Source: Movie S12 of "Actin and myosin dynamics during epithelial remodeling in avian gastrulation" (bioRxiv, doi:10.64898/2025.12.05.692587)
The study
The authors made transgenic Japanese quail reporting actin and myosin and film living, cultured embryos around gastrulation to study how cells of the epiblast, an epithelial sheet, change shape, rearrange or leave the sheet.

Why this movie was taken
It belongs to the drug experiments on cell death. The central epiblast of a stage HH 3 embryo is shown before treatment (left) and with camptothecin (right), a topoisomerase-1 inhibitor that causes DNA double-strand breaks and is used to induce apoptosis (100 µM in the methods). Magenta is Myosin-tdTomato (myosin regulatory light chain); green is LifeAct-mNeonGreen (F-actin); white is overlap. Yellow arrowheads were added by the authors to point at cells of interest. Confocal imaging; scale bar 10 µm. Clocks are hour:min:sec, each starting at zero: the left reads 00:53:09 and the right 01:29:39 in the last frame, so the left panel probably stops earlier. The interval is about 18 s per frame, estimated from the clock. Time between drug addition and the right panel's zero is not stated, nor whether both panels show exactly the same field.

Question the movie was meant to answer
Does camptothecin change the behaviour of epiblast cells and their actin and myosin, and if so, how?

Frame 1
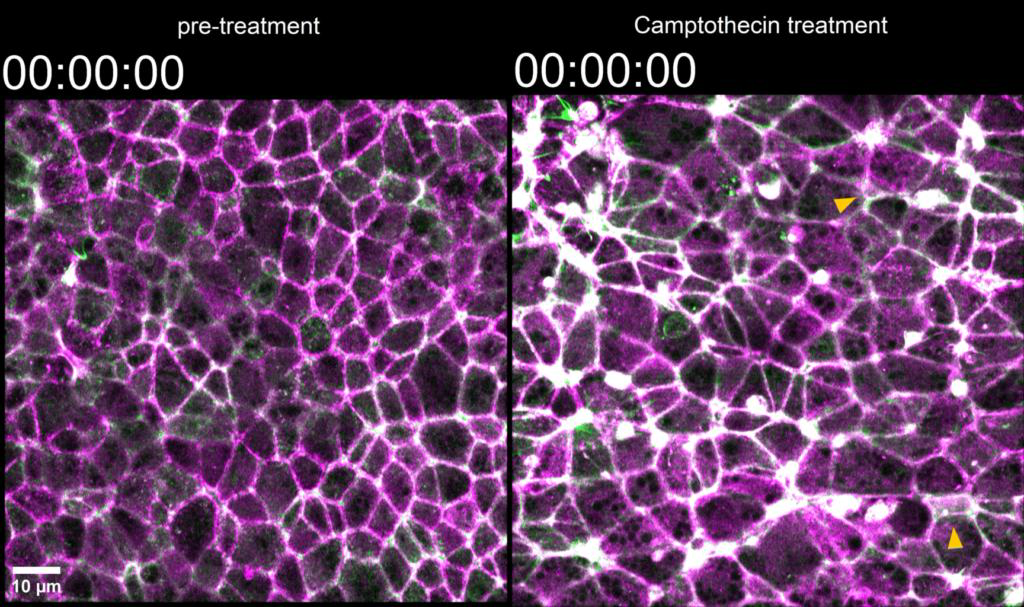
The epiblast is an epithelial sheet whose cells adhere at apical junctions, each lined by a cortical belt of F-actin (LifeAct) and myosin II (reported by its light chain). In epithelia generally, these belts carry tension that lets cells change neighbours, divide or shrink out of the sheet without opening a gap. Camptothecin traps topoisomerase 1 on DNA, and replication turns these complexes into double-strand breaks that can trigger apoptosis. The experiment asks how the sheet's actomyosin behaves when many cells may be dying.

Before treatment, the cells are mostly small, compact polygons with thin, continuous actomyosin borders and only a few dense spots, as expected of an intact sheet. The treated epiblast is already altered at its time zero: cell areas vary more, many cells are stretched, and actin and myosin are concentrated in thick cables and compact masses at cell meeting points. Several cells taper toward these masses, which are probably the constricted remnants of dying or extruding cells, with neighbours drawn in around them. Overlap is saturated there, so amounts cannot be compared. Round dark inclusions, perhaps yolk or lipid droplets or vacuoles, stand out in many treated cells. One frame cannot show death or extrusion; the fate of the arrowed cells is the test.

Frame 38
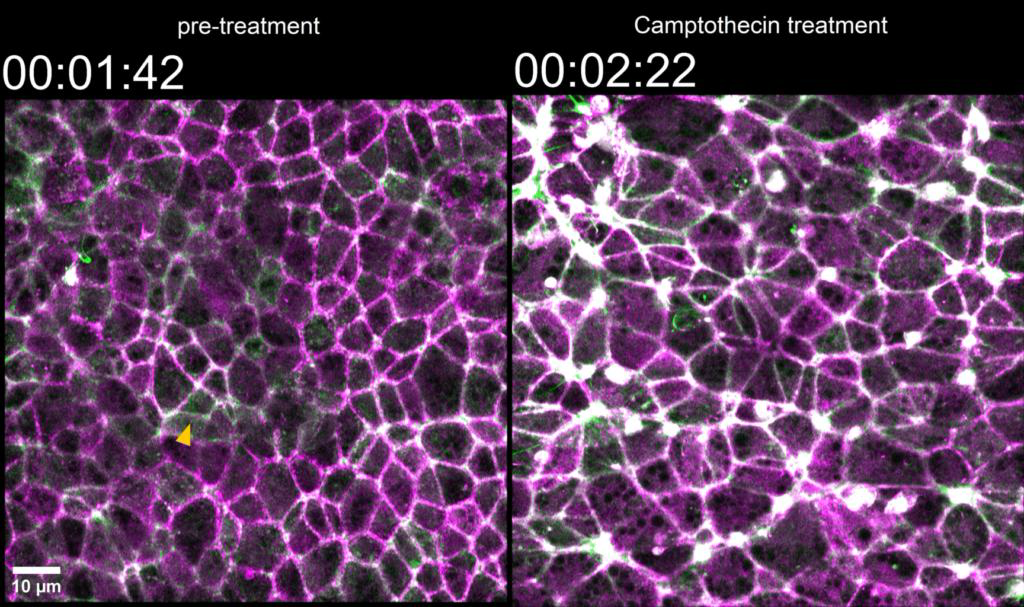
Under camptothecin, both cells marked at the start appear to constrict abruptly. Each was a pale patch of moderate actin and myosin signal that had barely changed by 20 s, yet by 00:02:22 a compact, overlap-rich node sits in its place with neighbours' borders radiating from it. This supports the earlier guess that at least some dense masses are collapsed cells rather than thickened junctions.

Probably the cell's own actomyosin network hypercontracts, as caspase-activated ROCK1 drives in other apoptotic cells, and the adherent neighbours are drawn inward, keeping the sheet closed. A contractile ring in the neighbours could contribute, but the overlapping signals cannot separate the two. Neither death nor expulsion from the sheet is shown, since a cell committed to ingression could also constrict its apex.

Most other treated cells keep their neighbours, so collapse is local. In the untreated sheet, the newly marked small cell keeps its thin cortical outline over 1.7 min, without such condensation so far.

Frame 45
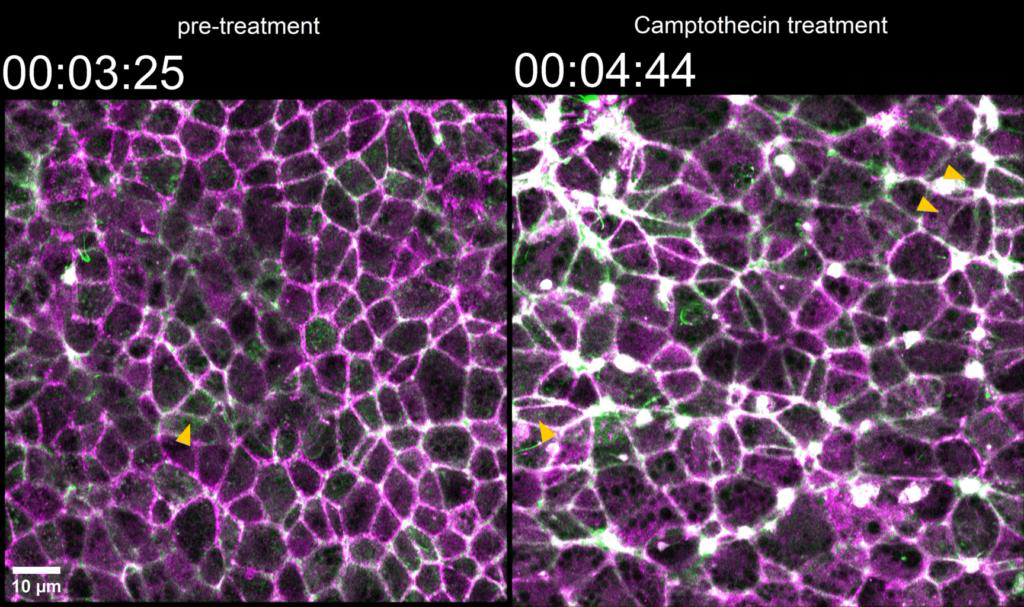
The treated epiblast mostly holds its arrangement over these 2.4 min. Its dense actomyosin masses neither disperse nor leave the sheet, and neighbours' borders still converge on them, so any removal of condensed cells is much slower than the abrupt constriction seen earlier. The borders stay joined, with no gap opening, suggesting that adhesion still holds. Three more cells are marked, but none has clearly collapsed yet.

One compact body, ringed by a thin, separate cell outline, changes from rounded to bean-shaped. It is probably a cell remnant being deformed, either inside a neighbour that has engulfed it or lying over or under that neighbour; without depth information these cannot be separated. Early embryonic epithelia in other species can engulf apoptotic cells.

Before treatment, the marked cell remains small but keeps its thin cortical outline and its neighbours. It has not condensed by 3.4 min, so if it is leaving the sheet, it is doing so more gradually.

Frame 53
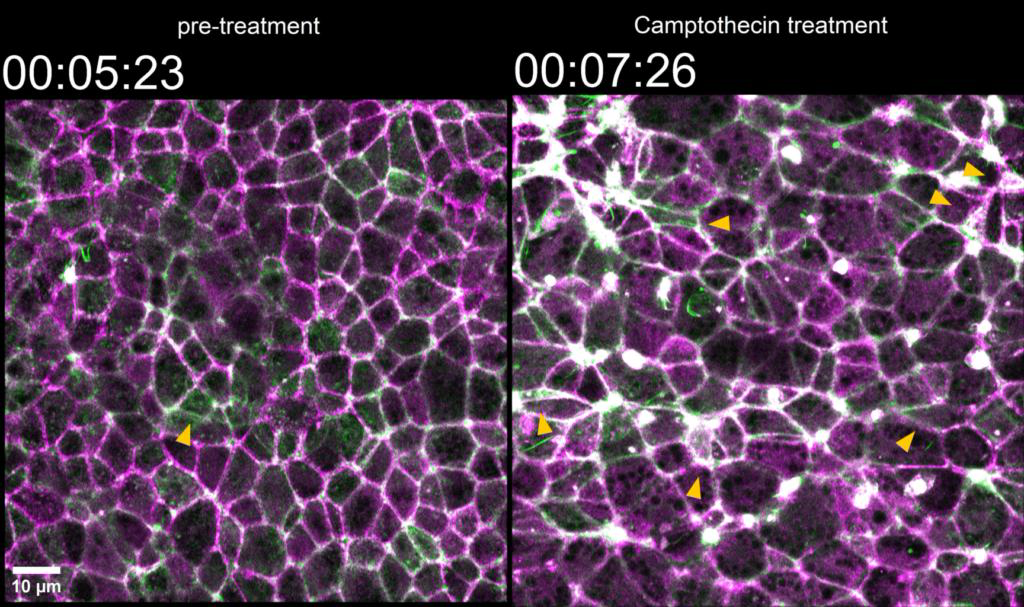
Two marked neighbouring cells in the treated epiblast now reveal a sequence leading into constriction. F-actin fills each cell first: LifeAct rises across the upper cell from about 00:05:04 and across the lower one from about 00:05:45, and myosin signal follows in each some 40 s to a minute later. The lower cell narrows while still LifeAct-dominated, then by 00:07:06 is a tapered, speckled patch rich in myosin. A third marked cell, lower in the sheet, gains LifeAct from about 00:06:25 and carries overlapping signal by 00:07:26, but has not yet shrunk to a node.

Probably an actin meshwork assembles beneath the apical membrane and myosin II then loads onto it and contracts it, perhaps under Rho/ROCK control. This favours contraction from within the cell over a neighbours' ring alone, and suggests that the pale patches at time zero were cells already in this phase. Shrinkage could also concentrate both reporters.

Other treated cells stay joined around them. Before treatment, the marked cell shows no such filling; one unmarked neighbour gains punctate myosin across its surface without collapsing.

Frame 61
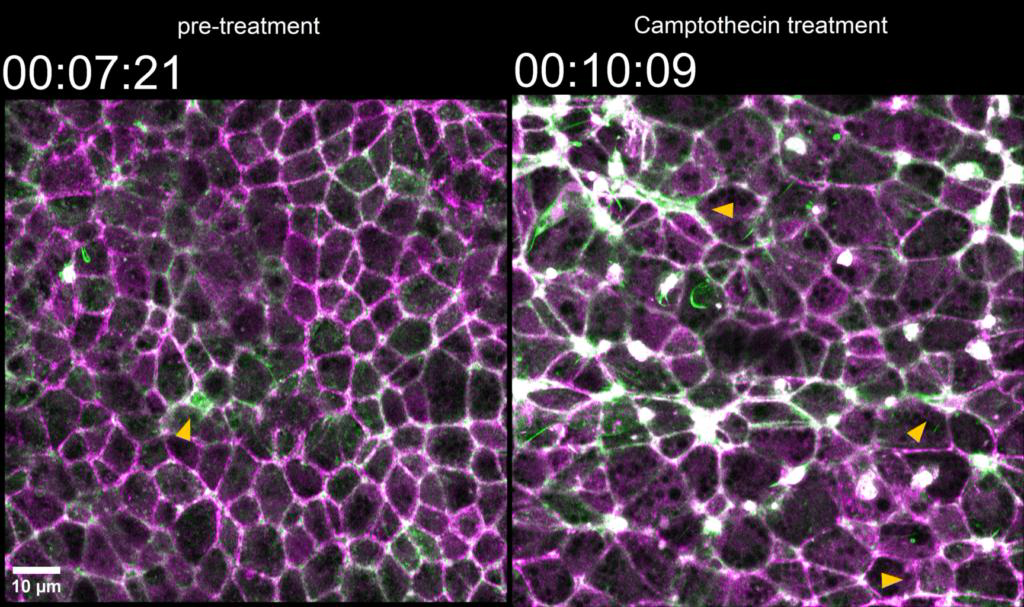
The third filled cell in the treated epiblast now completes the sequence: its overlap-rich interior at 00:07:26 shrinks to a star-shaped actomyosin node by about 00:08:47, then largely holds. Neighbours' borders radiate from the node without an obvious gap, so the collapsing cell probably pulls on them through junctions that still hold. Two other marked cells narrow into LifeAct-rich strips, the right-hand one mainly after 00:09:00, with overlap growing. That again fits F-actin assembly before strong myosin loading, though shrinkage also concentrates signal.

The untreated sheet changes the comparison. Its marked cell, which had shown no filling, gains F-actin from about 00:06:22 and is a small LifeAct-rich patch by 00:07:21. Actin-rich constriction therefore also occurs without the drug, probably during normal cell loss or ingression. Camptothecin may trigger this existing programme in more cells, with more myosin and stronger pull on neighbours. Whether the untreated cell leaves the sheet is not yet visible.

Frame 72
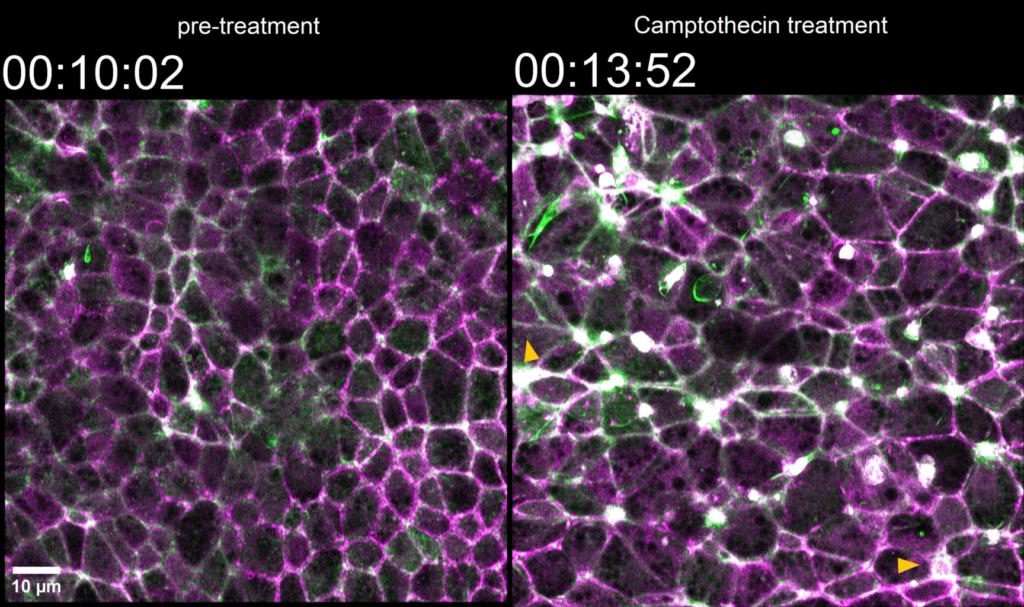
In the treated epiblast, the right-hand LifeAct-rich cell completes its constriction: overlap floods its narrowed interior by 00:10:49, and by 00:11:30 it is a compact node with neighbours' borders converging on it. The node then shrinks further, so this remnant, unlike the older persistent masses, may be sinking out of the imaged plane or being compacted; without depth, extrusion remains unproven. The upper marked strip also gains overlap and ends as a node. Near the lower edge, another marked cell becomes a smaller, speckled, overlap-rich patch without an obvious LifeAct-only phase, so F-actin assembly may not always visibly precede myosin loading.

Before treatment, the marked cell shrinks from its LifeAct-rich patch to a tiny overlap-rich spot by about 00:09:33, with no obvious gap. Its final constriction takes roughly three minutes from actin filling, similar to the right-hand treated cell. Camptothecin therefore probably makes this process more frequent rather than much faster.

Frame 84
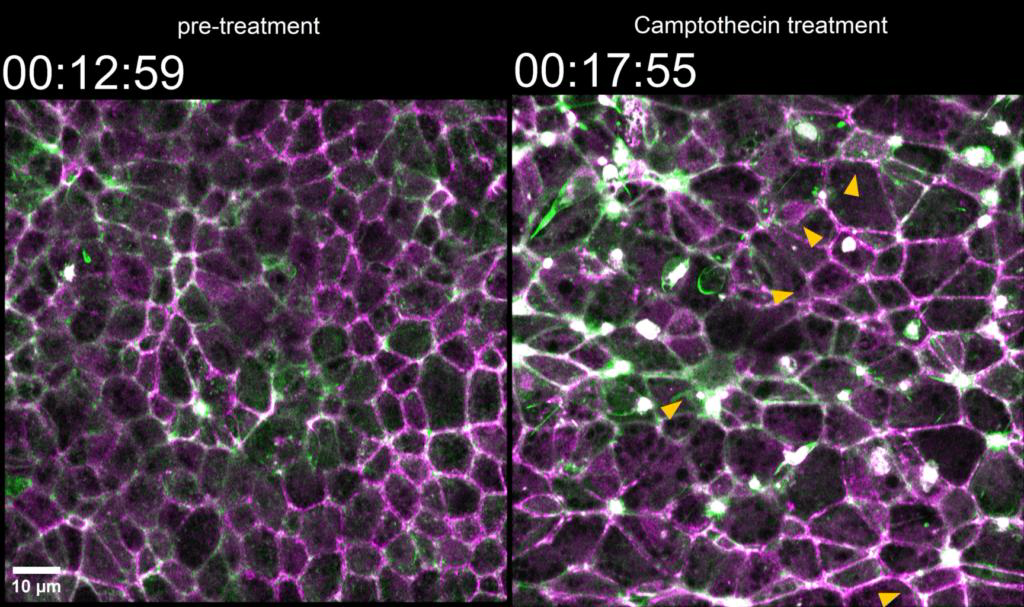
The treated epiblast continues to lose cell area one cell at a time. The speckled cell near the lower edge collapses into a star-shaped actomyosin node by about 00:15:13, and the node remains dense, with taut-looking neighbouring borders converging on it. That cell's patchy filling was therefore a step toward constriction.

A cell above the large central node enters the LifeAct-first phase: its diffuse signal roughly doubles between about 00:16:55 and 00:17:55, while myosin rises much less. A small marked cell farther up looks myosin-rich, but its interior myosin is steady throughout this interval and was already raised at the start, so it shows a standing difference between cells and not fresh recruitment. A myosin-rich appearance alone therefore does not mark a cell as about to collapse. The other upper marked cells have not formed nodes. Borders remain joined, so force can still pass between neighbours.

Before treatment, a junctional cluster brightens around 00:11:30 and then dims, perhaps a transient contraction, while one edge cell gains LifeAct. Neither establishes cell loss.

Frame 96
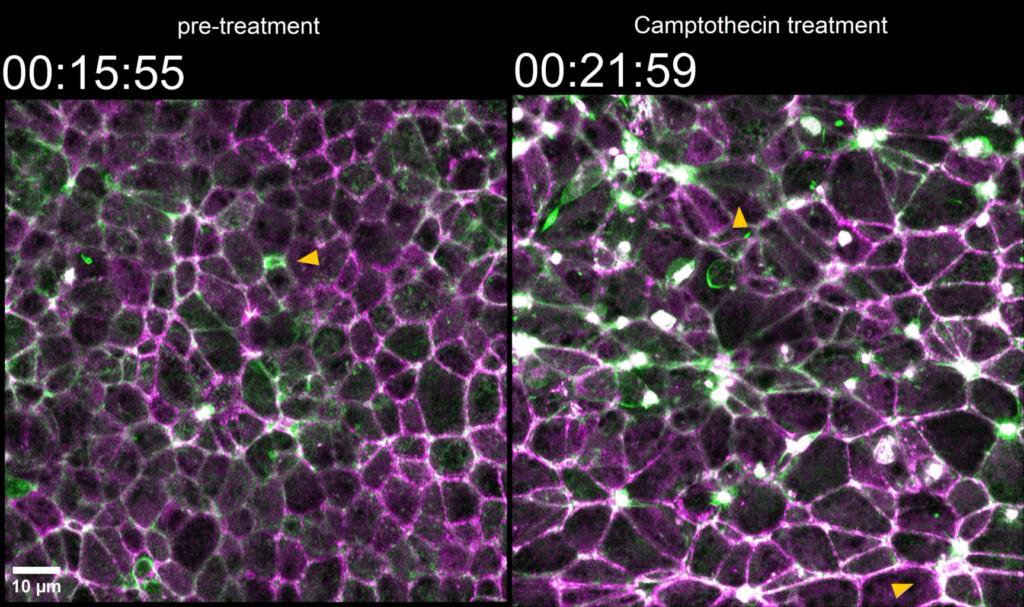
The treated epiblast loses four more apical areas in about four minutes, and the order of actin and myosin differs between them. The diffuse LifeAct-filled cell above the central node shrinks to a star by 00:19:17 and is overlap-rich by 00:19:57, and an upper marked cell fills with LifeAct by 00:18:36 and is a dense node 40 s later. The small cell between these two looks myosin-rich, but LifeAct and myosin rise in it together from about 00:18:30. Only the cell at the lower edge shows myosin clearly leading, doubling by 00:19:57 while LifeAct is up by about half and catches up near 00:21:39. There, myosin may be loading onto cortical F-actin already present.

Two of these collapses lie beside older nodes, so successive constrictions probably build the larger masses and rosettes. Pull from one collapse might promote the next, but shared drug damage could also cluster them. Neighbours' borders stay joined and lengthen toward the nodes.

Before treatment, the marked small cell becomes LifeAct-rich but does not condense by 00:15:55. A nearby group gains LifeAct and largely dims again, so actin enrichment alone does not commit cells to collapse.

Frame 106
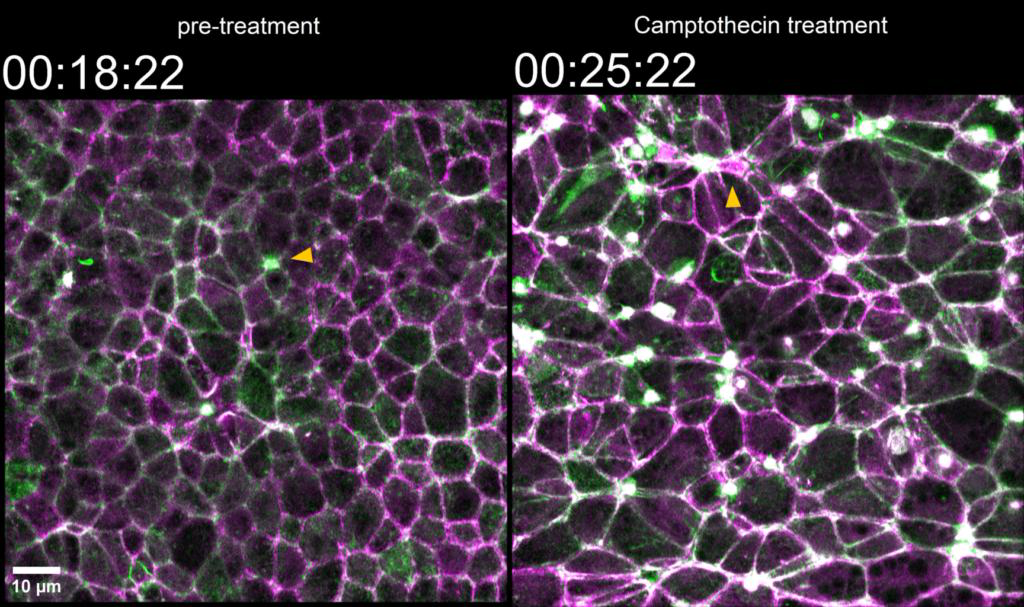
The treated epiblast continues to constrict cells against existing nodes, and in the upper marked cell myosin dominates the contraction. LifeAct and myosin first rise together, each to nearly twice its earlier level between about 00:22:00 and 00:23:20; myosin alone then surges nearly threefold from 00:24:00, while LifeAct holds until about 00:25:02. By 00:25:22 the cell is a small myosin-rich wedge against an older node. A weak actin layer therefore probably preceded the myosin recruited onto it, though narrowing also concentrates the reporter. This wedge has not yet become overlap-rich, so its contraction may be unfinished. A small myosin-rich cell below and to its right compacts into a dense, overlap-rich node over the same minutes, with neighbours' borders still joined to it.

Before treatment, the marked LifeAct-rich cell, which had not condensed earlier, shrinks to a solid spot by about 00:17:25 and holds there at 00:18:22, with no visible gap. The spot remains largely LifeAct-dominated, so this cell may constrict with less myosin loading, consistent with a milder form of the same process. Whether it then leaves the sheet remains unresolved.

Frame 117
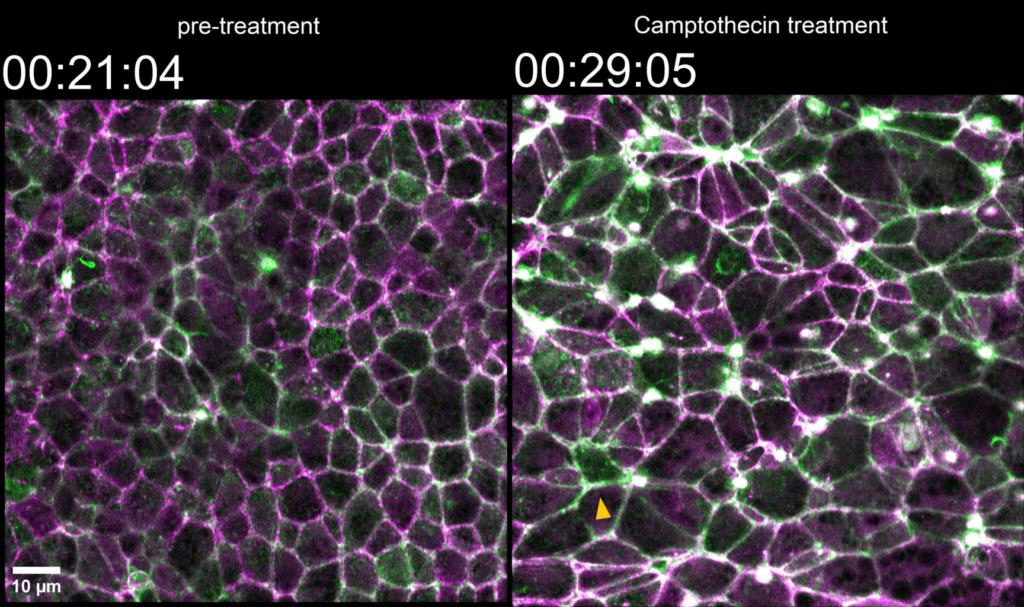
The upper marked cell in the treated epiblast finishes constricting. Its myosin-rich wedge merges into the overlap-rich mass beside it by about 00:26:43, which removes the earlier doubt about unfinished contraction. A second myosin-rich strip across that mass is no longer distinct by 00:29:05. Cells below remain stretched into a fan converging on the mass, so successive collapses probably add to one anchored, tension-bearing rosette.

Lower down, the newly marked cell looks LifeAct-dominated, but mainly because its interior has become poor in myosin, which falls to well below the sheet's typical level. Its LifeAct is nearly unchanged between 00:25:22 and 00:29:05 and its area holds, so the actin filling that precedes collapse elsewhere has not started here.

Before treatment, both constricted cells leave lasting remnants. The second persists as a LifeAct-dominated spot. Around the first, an overlap-rich spot since 00:09:33, neighbouring junctions gain myosin and converge from about 00:19:08, then fade by 00:21:04. Neighbours may be pulling on, or closing around, the remnant in a pulse; clearance is slow in either case.

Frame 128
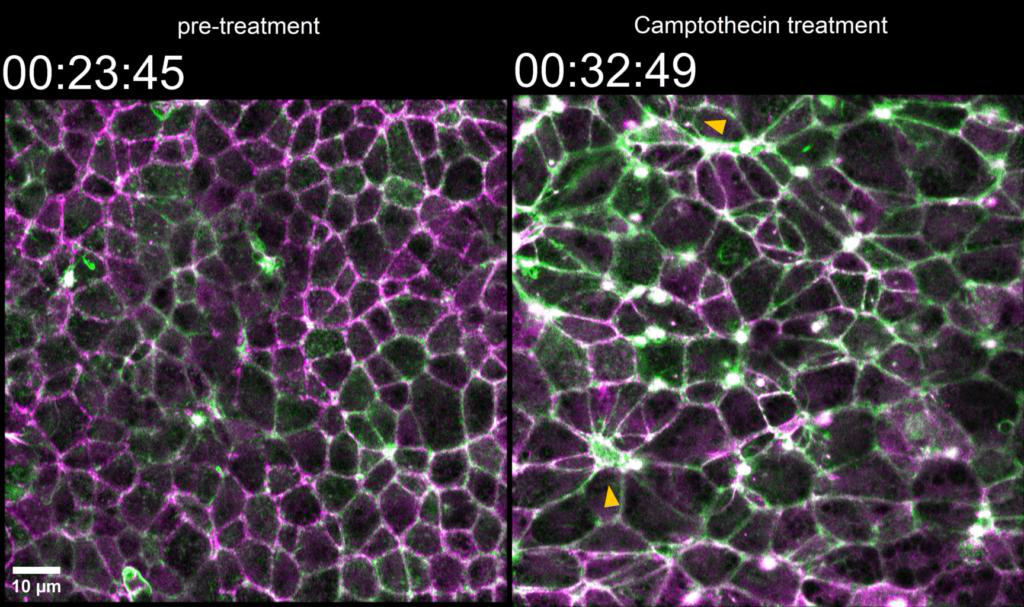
In the treated epiblast, the marked myosin-poor cell fills with F-actin and constricts in one quick sequence. Its interior LifeAct rises about threefold between 00:30:27 and 00:32:08, and myosin follows from about 00:31:07. Shrinkage overlaps with this filling, and by 00:32:49 the cell is a small star against the older node beside it. Myosin is now strongest around the edge of the shrinking patch with a dimmer centre, so a contractile ring, in this cell or its neighbours, probably works alongside the internal meshwork; shrinkage also concentrates both reporters. Neighbours above lengthen into a fan of narrow wedges, so their junctions still appear to carry its pull. Farther right, an unmarked LifeAct-rich patch becomes spiky from about 00:29:46, then shrinks; it could be another collapse or transient protrusive actin.

Before treatment, the second constricted remnant is not inert: from about 00:22:30 the compact spot pushes out round, LifeAct-lined lobes, clear by 00:23:04, and then draws into a tapered shape. This looks like blebbing, as apoptotic cells do when caspase-cleaved ROCK1 drives their cortex (PMC8087448), although no death marker is present.

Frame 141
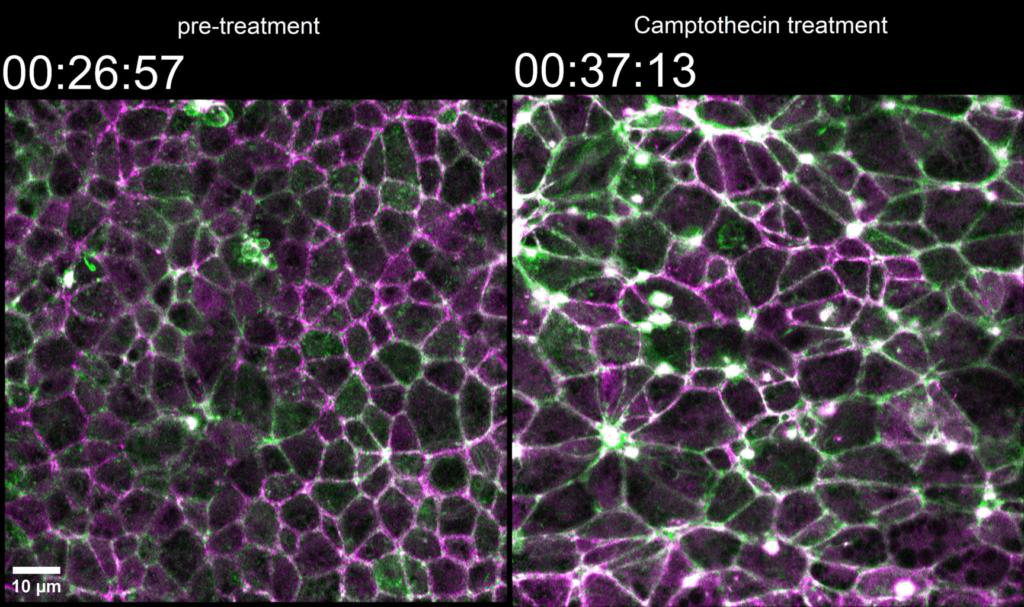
The marked cell in the treated epiblast finishes constricting by compacting. Its speckled, LifeAct-rich star draws into a smaller overlap-rich node, mostly by 00:35:11, as the myosin rim closes over its dimmer centre, then tightens slowly to 00:37:13. Fast contraction thus gives way to slow consolidation, probably as myosin II condenses the actin meshwork, though crowding also concentrates both reporters. The fan of neighbours neither relaxes nor tears, so the node still appears anchored by junctions. One wedge in it stays myosin-rich throughout without collapsing: myosin enrichment does not by itself force rapid constriction.

Before treatment, the blebbing remnant keeps reshaping, with LifeAct-lined lobes rounding, shrinking and reappearing over a wider area until they form a cluster of small rings at 00:26:57. Such sustained blebbing favours an apoptotic cell over simple ingression. A separate LifeAct-rich ring near the lower edge shrinks and is gone by 00:26:27, through clearance or loss from the imaged plane. Another lower cell gains LifeAct at about that time, to roughly one and a half times its earlier level, without condensing yet.

